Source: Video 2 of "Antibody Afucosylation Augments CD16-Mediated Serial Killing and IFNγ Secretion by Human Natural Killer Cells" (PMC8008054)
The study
The authors mix primary human NK cells from blood donors with CD20-expressing B cell lines (721.221 or Daudi) coated with an IgG1 anti-CD20 antibody or its afucosylated version, which binds the NK cell receptor CD16 more strongly. They film individual cell-cell contacts and compare the two antibodies.

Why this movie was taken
It is an example from the microwell imaging, with target cells coated with the unmodified anti-CD20 antibody. Which of the two target lines is shown is not stated. NK cells are blue (Calcein Red-Orange), target cells green (Calcein Green), dead cells red (To-Pro-3), overlaid on brightfield. Fibronectin-coated microwells, one NK cell per three targets, 20x confocal. Single enlarged region; one image every 3 min; the printed clock, read as h:min, runs from 00:00 to 03:00. No scale bar is visible in the frames seen.

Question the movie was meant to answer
How does an NK cell interact with the antibody-coated target cells around it, how long do contacts last, and what happens to the targets, and when?

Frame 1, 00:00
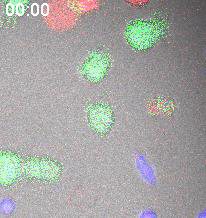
Natural killer cells are lymphocytes that search by crawling and kill by touch. Here the B-cell targets carry anti-CD20 IgG1, whose Fc tails can engage CD16 on an NK cell. From other work, CD16 clustering at the contact triggers signalling, polarisation of lytic granules, and release of perforin and granzymes. Letting go frees the NK cell for other targets, and shedding of CD16 helps it detach (PMC6122987), though an NK cell can also reach a second target while still holding the first. The movie asks how long such contacts last and whether, and how soon, each target dies. Live targets hold Calcein Green in the cytosol; when the membrane fails, calcein leaks out and To-Pro-3 reaches the DNA.

At the start, the central NK cell is elongated and free of any target, a shape that suggests it is polarised for migration on fibronectin, though one frame cannot show movement. Other NK cells near the margins look rounder. Most targets retain calcein and so have intact membranes, including two pressed together as a pair. Several cells at the upper edge are already To-Pro-3 positive, and a small, broken-up body near the central NK cell carries To-Pro-3 with patchy calcein, probably a dying cell or its remains. These deaths precede the recording, so they could reflect earlier NK attack or handling damage and cannot be credited to this NK cell.

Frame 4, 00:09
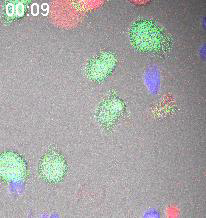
The central NK cell is searching: it crawls about three of its own body lengths in 9 minutes, which confirms the migratory polarity suspected at the start. It turns on the way, passing close to the tip of a calcein-bright target and then between that target and the To-Pro-3-positive remains, and now lies just short of the upper target. It neither stops nor rounds up, so any touch was brief. CD16 probably met too little antibody, or for too short a time, to deliver a stop signal, though contacts shorter than 3 minutes could be missed.

A second NK cell, round at first, has stretched, moved up and now abuts the left-hand target, apparently its first contact. That target keeps its calcein, and its former partner has separated from it, also intact. The targets extend and retract protrusions, so they are active too. A small To-Pro-3-positive cell appears beside an NK cell at the lower edge; its identity and time of death are unknown.

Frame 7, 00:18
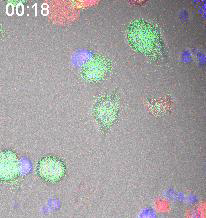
The central NK cell has gone from searching to engaging. By 00:12 it lies alongside the upper target, but it leaves within 3 minutes, so that touch did not hold it. At 00:15 it is flattened broadly against the neighbouring target, with a narrow tail pointing away. This shape fits a crawling cell spreading its front over a surface where CD16 can bind antibody. By 00:18 it is rounder and on the target's opposite upper side, still attached. It probably crawled around the target, though the target turning could contribute. The rounding suggests that migration is giving way to adhesion, but a settled synapse is not yet established.

The left NK cell has kept its contact for about 9 minutes, rounding up while shifting from beneath its target to the side facing the former partner. Both engaged targets retain calcein and exclude To-Pro-3, so contact has not yet produced membrane failure; granule release cannot be seen with these dyes.

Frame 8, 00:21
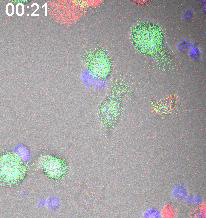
The central NK cell stays attached to its target but has not settled. Over 3 minutes it moves from the target's upper side to its lower side and changes from compact to broadly spread against the surface. This weakens my reading that rounding marked a shift from migration to adhesion. More likely, the NK cell is still crawling over the antibody-coated membrane, with CD16 and integrin bonds strong enough to hold it but not to fix a stable synapse. Crawling does not rule out attack: in other work, NK cells kept moving on rituximab-coated surfaces yet still released granules (PMC6122987). The target barely moves, so its rotation could explain only part of the shift. Contact has now been seen for 6 minutes.

The left NK cell likewise slides toward the top of its target, at about 12 minutes of contact. Both engaged targets keep calcein and exclude To-Pro-3, so neither membrane has failed. Targets with no NK cell attached also extend pale, probably thin lobes; the upper one already bore such a lobe by 00:09, before its brief touch at 00:12, so these probably reflect the cells' own motility rather than injury.

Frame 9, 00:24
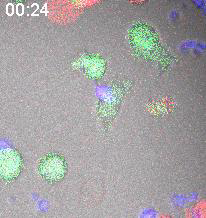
The central NK cell has moved on to another target without visibly killing the one it held. Its body has left the target it gripped from 00:15 to 00:21 and now nestles against the elongated, dimmer target just below, in the angle between its two lobes. A faint strand still points back to the first target, probably a trailing uropod whose last bonds are letting go, so the main contact lasted about 6 to 9 minutes. This supports the view that no stable synapse had formed. The released target keeps calcein, excludes To-Pro-3 and extends a new protrusion, though a lethal hit with delayed death remains possible.

The NK and target signals overlap at the new contact, suggesting close apposition or one cell lying partly over the other. This target was already dim and spread before contact, so its weak calcein is not evidence of attack. The left NK cell stays attached at about 15 minutes, now on top of its still-intact target, whose untouched former partner has rounded up without losing calcein.

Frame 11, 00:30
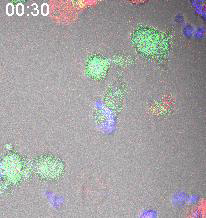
The central NK cell is still crawling over its second target rather than parking on it. Its body crosses to the target's far flank by 00:27 and reaches the lower end by 00:30, with a narrow tail trailing over the dim cell, so at 6 minutes of contact adhesion still permits migration. The target reshapes around it but keeps its weak calcein and excludes To-Pro-3.

The left target changes more abruptly. Smooth and round at 00:24, after about 15 minutes of contact, it bears several lobes by 00:27 and still does at 00:30. Its NK cell slips out of view at 00:27, with only a trace of its dye at the target's outer edge at 00:30, so it has probably crawled round to the far side. The lobes could be early blebbing, when caspases activated by granzyme drive cortical contraction, but the target's calcein persists and To-Pro-3 stays out, so death is not shown. Ordinary motility remains possible: the first, released target likewise withdraws one protrusion and extends a pale lobe opposite, still intact, while the upper target, with no NK cell attached, draws in its tail.

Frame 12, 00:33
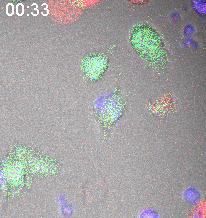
The central NK cell keeps crawling over its second target, now at about 9 minutes of contact. It reverses from the lower end to the upper flank, and its signal overlaps much of the target, so it probably lies partly over or under it. The target, spread into separate lobes at 00:30, has drawn together into a compact body with a short process at each end, still holding weak calcein and excluding To-Pro-3. It could be contracting in response to the NK cell or just changing shape.

The left target stays lobed around a bright core, as at 00:27 and 00:30, so early blebbing remains possible. Its former partner, with no NK cell visibly touching it, also changes within 3 minutes, but from round to one broad, paler sheet that meets the engaged target; To-Pro-3 stays out, so it has probably flattened. The first, released target withdraws most of its pale lobe, and the upper target elongates. Targets therefore change shape without attack, and a single lobed frame is not a sign of death; whether lobes persist should be more telling. The left NK cell's dye shows again at its target's outer edge, about 24 minutes after first contact, without visible killing.

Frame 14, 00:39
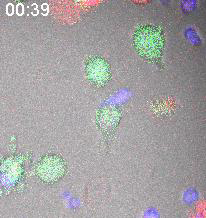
The central NK cell is pulling off its second target but is held back by its tail. By 00:36 its body has left the target and stretched away from it, with a broad front and a narrow rear still touching the target's upper edge. At 00:39 it has hardly advanced. The rear is probably a uropod anchored by remaining integrin or CD16-antibody bonds, so migration has resumed before adhesion is fully released. Main-body contact lasted about 9 to 12 minutes, and the tail has now extended it to about 15.

This target rounds up as the NK cell withdraws, then extends a pale process on the opposite side, still holding its weak calcein and excluding To-Pro-3. The first target also remains intact about 15 minutes after release, making rapid lysis unlikely but not excluding delayed death.

On the left, the former partner separates and rounds up again, confirming reversible lobing. The engaged target stays lobed and intact after about 30 minutes of contact, so a response to its NK cell remains possible.

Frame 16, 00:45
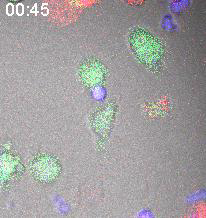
The central NK cell has freed itself from its second target and re-engaged the first, which it left about 20 minutes ago. At 00:42 it had shortened toward its tail, still anchored to the second target after about 18 minutes. By 00:45 it has let go and sits as a compact sphere against the first target's lower side. Myosin-driven contraction probably released the tail, and the nearby antibody-coated surface then recaptured the cell. Rounding fits a stop signal from CD16, but similar rounding at 00:18 gave way to crawling within 3 minutes, so a stable synapse is not shown.

Both targets keep calcein and exclude To-Pro-3. The second now has calcein filling its lower process, consistent with living cytoplasm flowing into a protrusion. The left target remains lobed but intact, though its NK cell is no longer visible; the view has drifted, so it may be just outside rather than detached. Another NK cell crawls toward the upper target without touching it.

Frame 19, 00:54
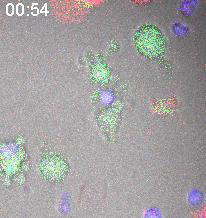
The first target is probably starting to die under its second NK attack. The central NK cell spreads broadly along the target's lower side at 00:48, holds that place at 00:51, then rounds up, still beside it and now also against the second target. This contact stays put for about 9 minutes, so it looks more like a synapse than the earlier crawling. Between 00:51 and 00:54 the target abruptly shrinks to a smaller body surrounded by calcein-filled lobes, one apparently detached. That is faster and more fragmented than its earlier lobing, and fits apoptotic blebbing after granzyme delivery. To-Pro-3 stays out, so its membrane still holds; damage from the first contact may have contributed.

The left NK cell reappears over its target, so it was probably hidden rather than gone. That target has now kept rounded lobes for nearly 30 minutes, unlike its partner's brief spreading, which strengthens the blebbing reading, though calcein persists. The second target still looks intact. Another NK cell draws up against the upper target at 00:48, perhaps touching it, and pulls back by 00:51; that target shows only a narrowing tail.

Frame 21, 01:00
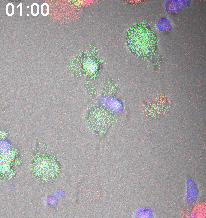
The first target continues what looks like apoptotic blebbing, while the central NK cell shifts to the second target. By 00:57 its lobes have rearranged around a small core, and by 01:00 that core is compact and bright, with a pale lobe on one flank. Sustained blebbing strengthens the death reading: caspase-activated ROCK1 probably drives cortical contraction. Two pale calcein-filled pieces also lie between the targets, but the second target had raised a process there at 00:51, so they may belong to it and do not prove fragmentation. The core keeps calcein and excludes To-Pro-3, so the membrane still holds, as expected before secondary lysis.

The NK cell parts from the core by 00:57, ending about 9 to 12 minutes of renewed contact before any membrane failure. It still touches one of the pale pieces and elongates along the second target, which remains intact.

Another NK cell reaches the upper target's edge at 01:00, after coming close at 00:48. The left target stays lobed and calcein-positive after about 50 minutes of contact, so its death is still unproven.

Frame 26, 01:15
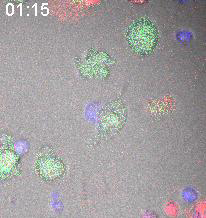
The first target keeps blebbing although the NK cell has left it. Its compact core re-spreads by 01:03, throws out a rounded bleb at 01:06 to 01:09, then gathers into a broad, lobed body that retains calcein and excludes To-Pro-3. It does not return to the smooth oval it had before 00:54. Re-spreading does not argue against death, because apoptotic lymphoid cells can bleb dynamically for hours before they lyse (PMC6288192), but sublethal injury remains possible. A pale piece that lay beneath it joins the second target at 01:03, so that piece was probably the second target's process.

The central NK cell crawls around the second target, from above to below and then up its outer flank, rounding there by 01:15. This contact has lasted about 20 minutes without membrane failure. The left NK cell slides to its target's edge after about 65 minutes, leaving it calcein-positive.

The other NK cell leaves the upper target by 01:06; that target withdraws its tail and rounds up intact. At the lower edge, an NK cell's position gains To-Pro-3 signal from 01:06, suggesting NK death or overlap with a dead cell.

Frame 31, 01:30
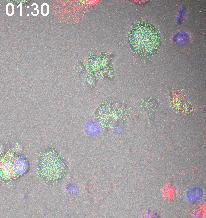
The central NK cell has changed from crawling to holding one place on the second target, its longest contact so far at about 35 minutes. It shrinks to a sphere on the outer flank, slides to the lower side by 01:24 and stays there through 01:30, which fits a synapse better than its earlier circling, though granule release remains unseen. A small, faint NK-dye signal emerges on the target's other lower side from 01:21, perhaps an NK process passing beneath it, a shed piece or another cell partly out of focus.

The target sends a process toward the To-Pro-3-positive remains, and by 01:27 a pale calcein-filled lobe looks separate from it. The lobe could be a shed fragment, suggesting injury, or still joined by an unseen thread. The target's body is ragged but excludes To-Pro-3.

The first target, free of NK cells for about 30 minutes, keeps remodelling its lobes without lysis. The left NK cell moves back over its intact target after about 80 minutes.

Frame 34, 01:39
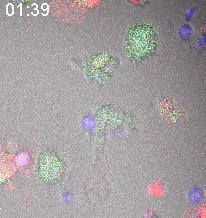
The left target is the first engaged cell seen to lose its membrane barrier, about 85 to 90 minutes after its NK cell arrived. To-Pro-3 rises at 01:33, clearly dominates by 01:36 and strengthens by 01:39 as calcein falls, with To-Pro-3-tinged blebs around it. Its long lobed phase, about 65 minutes since 00:27, followed by late leakage fits granzyme-driven apoptosis ending in secondary lysis better than immediate perforin rupture, and favours my earlier blebbing reading, though granule release is unseen and death receptors remain possible. Its former partner stays intact, even though the NK cell lies almost against it at 01:36. The left NK cell also turns mixed in signal; it may be becoming leaky itself, or be overlapped by dying target material.

The central NK cell moves from the second target's lower side back to its outer flank, so the suspected synapse was not fixed, after about 45 minutes of contact. That target's pale lobe rejoins its body by 01:39, so it was probably tethered rather than shed, and a new process extends below. The first target still remodels without lysis.

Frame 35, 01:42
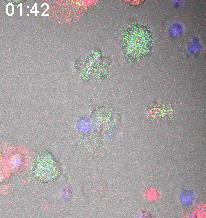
The central NK cell still grips the outer flank of the second target, at about 48 minutes of contact, and has stayed compact and nearly fixed there since 01:39. This would fit a renewed stop signal through CD16, but earlier pauses gave way to crawling, so a lasting synapse is not shown. The target redistributes its cytoplasm around the NK cell: it withdraws the process that pointed toward the To-Pro-3-positive remains, gathers calcein into a small rounded core, and broadens its narrow lower process into a pale lobe. This could be contraction and blebbing from injury or its usual reversible lobing; To-Pro-3 stays out, so its membrane holds.

The left target remains permeable, with To-Pro-3 in its body and surrounding blebs, consistent with irreversible lysis. Its NK cell still retains its own dye against that signal, so overlap remains as plausible as leakage. The first target rearranges its lobes, while the untouched former partner stays intact.

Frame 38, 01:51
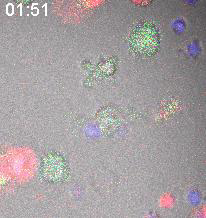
The left target is completing its lysis. Its ragged, blebbed outline gives way by 01:48 to a smooth, rounded body filled with To-Pro-3, which stands out more strongly by 01:51. This fits secondary necrosis: a leaky membrane balloons as the cell loses osmotic control, and To-Pro-3 probably binds nucleic acid released through the swollen cell. Its NK cell's dye fades into that signal, through leakage or overlap. The former partner beside it keeps its calcein, so the damage has not visibly spread.

The central NK cell holds the second target's outer lower flank, at about 57 minutes of contact. The target rounds off a calcein-filled lobe beneath it at 01:45, loses it by 01:48, then extends pale lobes on both sides, still excluding To-Pro-3. The faint NK-dye signal opposite becomes a distinct rounded body, making a separate NK cell or fragment likelier than a process.

The first target again draws into a compact core among lobes, as at 01:00. It has now stayed lobed for nearly an hour, far longer than the former partner's brief spreading, which favours slow apoptosis over ordinary motility. Its calcein persists and no sustained rise in To-Pro-3 is clear, so death is not yet proven.

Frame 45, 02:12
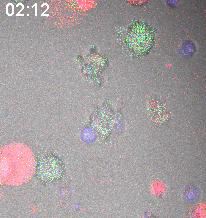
The central NK cell has settled into its most stable contact yet. Through about 78 minutes on the second target it stays round on the outer lower flank, with none of its earlier circling. This fits sustained CD16 and integrin adhesion, and would favour a synapse, but long attachment alone does not show killing. The target remains active: its side lobes are gone by 01:57, when a pale lower lobe appears, fills with calcein by 02:00, then narrows. It still excludes To-Pro-3, while the faint NK-dye body holds its opposite flank.

The first target, condensed at 01:51, re-spreads by 01:57 but stays knobbly, still calcein-positive about 75 minutes after release. It has not recovered a smooth outline, so slow apoptosis with the membrane still holding remains likelier than recovery. The upper target also extends a pale lobe from 02:00 without a visible NK cell attached, so lobing alone is a poor sign of attack; it is the persistence that sets the first target apart.

The left target is now a smooth, swollen To-Pro-3-filled body, consistent with completed secondary necrosis. Its paler inner region follows on from the place where its NK cell was last resolved and still carries extra NK dye, so this is more likely the NK cell, overlapped or dying, than the target's nucleus. The former partner beside it stays intact.

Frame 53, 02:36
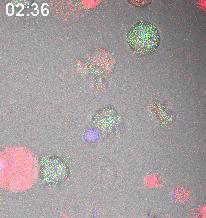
The first target is losing its membrane barrier in two steps. Faint To-Pro-3 gathers in its upper body from about 02:15 and grows patchily through 02:33 while calcein remains elsewhere; then by 02:36 To-Pro-3 covers more than three times that area, in paler, swollen lobes with only remnants of calcein. From other work, To-Pro-3 can enter early apoptotic cells through caspase-opened pannexin 1 channels (PMC6288192), so the first step may be channel entry and the second lysis. After about 100 minutes of blebbing, this fits a slow death programme started by granzyme or death receptors during the earlier contacts, although the NK cell's body left about 95 to 100 minutes ago; causation is unproven.

The central NK cell stays on the second target for about 102 minutes. That target draws into a rounder, calcein-positive body, so long attachment still has not produced lysis. The NK-dye body opposite fades. The upper target also rounds up intact.

An NK cell at the lower margin loses the last of its dye and gains To-Pro-3 in place from about 02:21, suggesting its own death. Near the upper target, a To-Pro-3-positive cell appears at 02:15 where an NK cell had been, but it then shifts away, so a drifting dead cell is equally possible.

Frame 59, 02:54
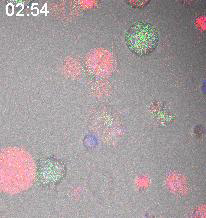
The second target now appears to be losing its membrane barrier, with the central NK cell still at its edge after about 120 minutes. The target becomes increasingly ragged, but keeps calcein through 02:51. By 02:54 only a small calcein remnant survives among pale, swollen lobes with faint To-Pro-3. This onset resembles the first target's at 02:36 and fits a slow death programme ending in lysis. It gives the long attachment a likely lethal outcome, though granule release is unseen. The central NK cell stays round and excludes To-Pro-3. The NK-dye body opposite becomes distinct at 02:51, then shows mixed To-Pro-3, through its own leakage or overlap with a target lobe.

The first target's lysis advances as its lobes balloon into rounded To-Pro-3-filled bodies, probably through lost osmotic control. The upper target and former partner keep calcein, so death remains selective. The lower NK cell swells as its To-Pro-3 strengthens, supporting its own death.

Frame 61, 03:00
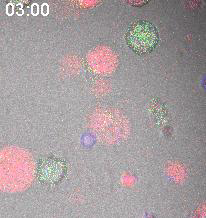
The second target's lysis is now clear: it swells as its membrane barrier fails, with the central NK cell still attached after about 126 minutes. By 02:57 its ragged lobes are merging into a broader body with rising To-Pro-3, and by 03:00 that body is a rounded balloon holding only flecks of calcein. Loss of osmotic control probably drives the swelling, as in the left target. The NK cell stays round and largely free of To-Pro-3, so it survives its target's lysis but has not detached. Residual NK dye within the balloon suggests that the body opposite is overlapped or leaking.

The first target's main body becomes smoother and fills with To-Pro-3, leaving calcein only as a crescent between its lobes.

All three targets held for long or repeated contacts have lysed, each more than an hour after first contact, while the briefly touched upper target and the former partner remain intact. This fits contact-dependent, slow, serial killing, but without an antibody-free control CD16's role stays inferred.

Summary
NK cells find targets by crawling and kill by contact. From other work, CD16 binding antibody on the target triggers release of perforin and granzymes, and NK cells can do this while still moving over the coated surface (PMC6122987). Here the central NK cell searches until about 00:12, crawls over the first target from 00:15 to 00:21, then moves to the second. Its tail holds it there until about 00:42. It regrips the first target from 00:45 to about 00:54, shifts back to the second by 01:00, and from about 01:51 stays nearly fixed until 03:00. Another NK cell engages the left target from 00:09.

The left target turns lobed at 00:27 and the first at 00:54, and neither becomes smooth again before lysis, unlike the former partner, which re-rounds within about 6 minutes. To-Pro-3 then enters the left target at 01:33–01:36, the first faintly from about 02:15 and fully by 02:36, and the second around 02:54. Each swells as its barrier fails, probably through secondary lysis. The upper target, touched only briefly, and the former partner still exclude To-Pro-3 at 03:00. Calcein fades in these survivors too, so weak calcein alone is not damage.

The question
The movie answers this partly. The central NK cell contacts two main targets in alternation: early contacts last about 6–18 minutes, including tail attachment, but the last lasts about two hours and has not ended at 03:00. All three extensively contacted targets lose membrane integrity, about 85, 140 and 150 minutes after first contact (01:33–01:36, 02:33–02:36, 02:54–03:00). This is slow: in other work, rituximab-coated Daudi cells lysed at a median of 66 minutes, or 95 for later kills (PMC6122987). In a companion movie with unmodified anti-CD20, a target took up To-Pro-3 within about 2 minutes of the start and its NK cell then left, so this antibody can also give fast killing. The first target here lyses well after the NK cell's body has left, so contact duration and time to death are separable. The frames at 00:30, 01:00, 01:42 and 03:00 show the sequence. Granule release is unseen, 3-minute sampling misses brief touches, and one movie without antibody-free or afucosylated cells cannot test CD16's role or the effect of fucose.

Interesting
1. The left and first targets stay lobed for about 65 and 100 minutes before lysis. This fits slow apoptosis; the first target's brief, repeated contacts resemble Fas ligand killing, which built up over several short contacts in other work (PMC5216932), but granzyme is equally possible. In a companion movie a target lobed for about an hour, then re-rounded without clear lysis, so lobing is not always lethal. Confidence: high for persistence, low for pathway. Test: caspase-8 and granzyme B reporters in targets.

2. The central NK cell stays attached as its second target lyses. Persistent CD16–antibody bonds could hold it, since blocking CD16 shedding impairs detachment, or slow target execution could, since blocking target caspases prolongs contact (both discussed in PMC6122987). Confidence: high for attachment, low for cause. Test: image CD16 shedding and target caspases together, filming longer.

3. Some NK cells appear to die: one at the lower margin loses its dye, gains To-Pro-3 from about 02:21 and swells, and the left NK cell's dye is last seen inside its lysed target's outline. In other work 23% of NK cells in contact with targets died over 8 hours (PMC6122987). NK-on-NK killing or light damage are alternatives. Confidence: moderate for the lower cell, low for those overlapping dying targets. Test: NK-only and antibody-free wells under matched illumination, with a permanent NK label.

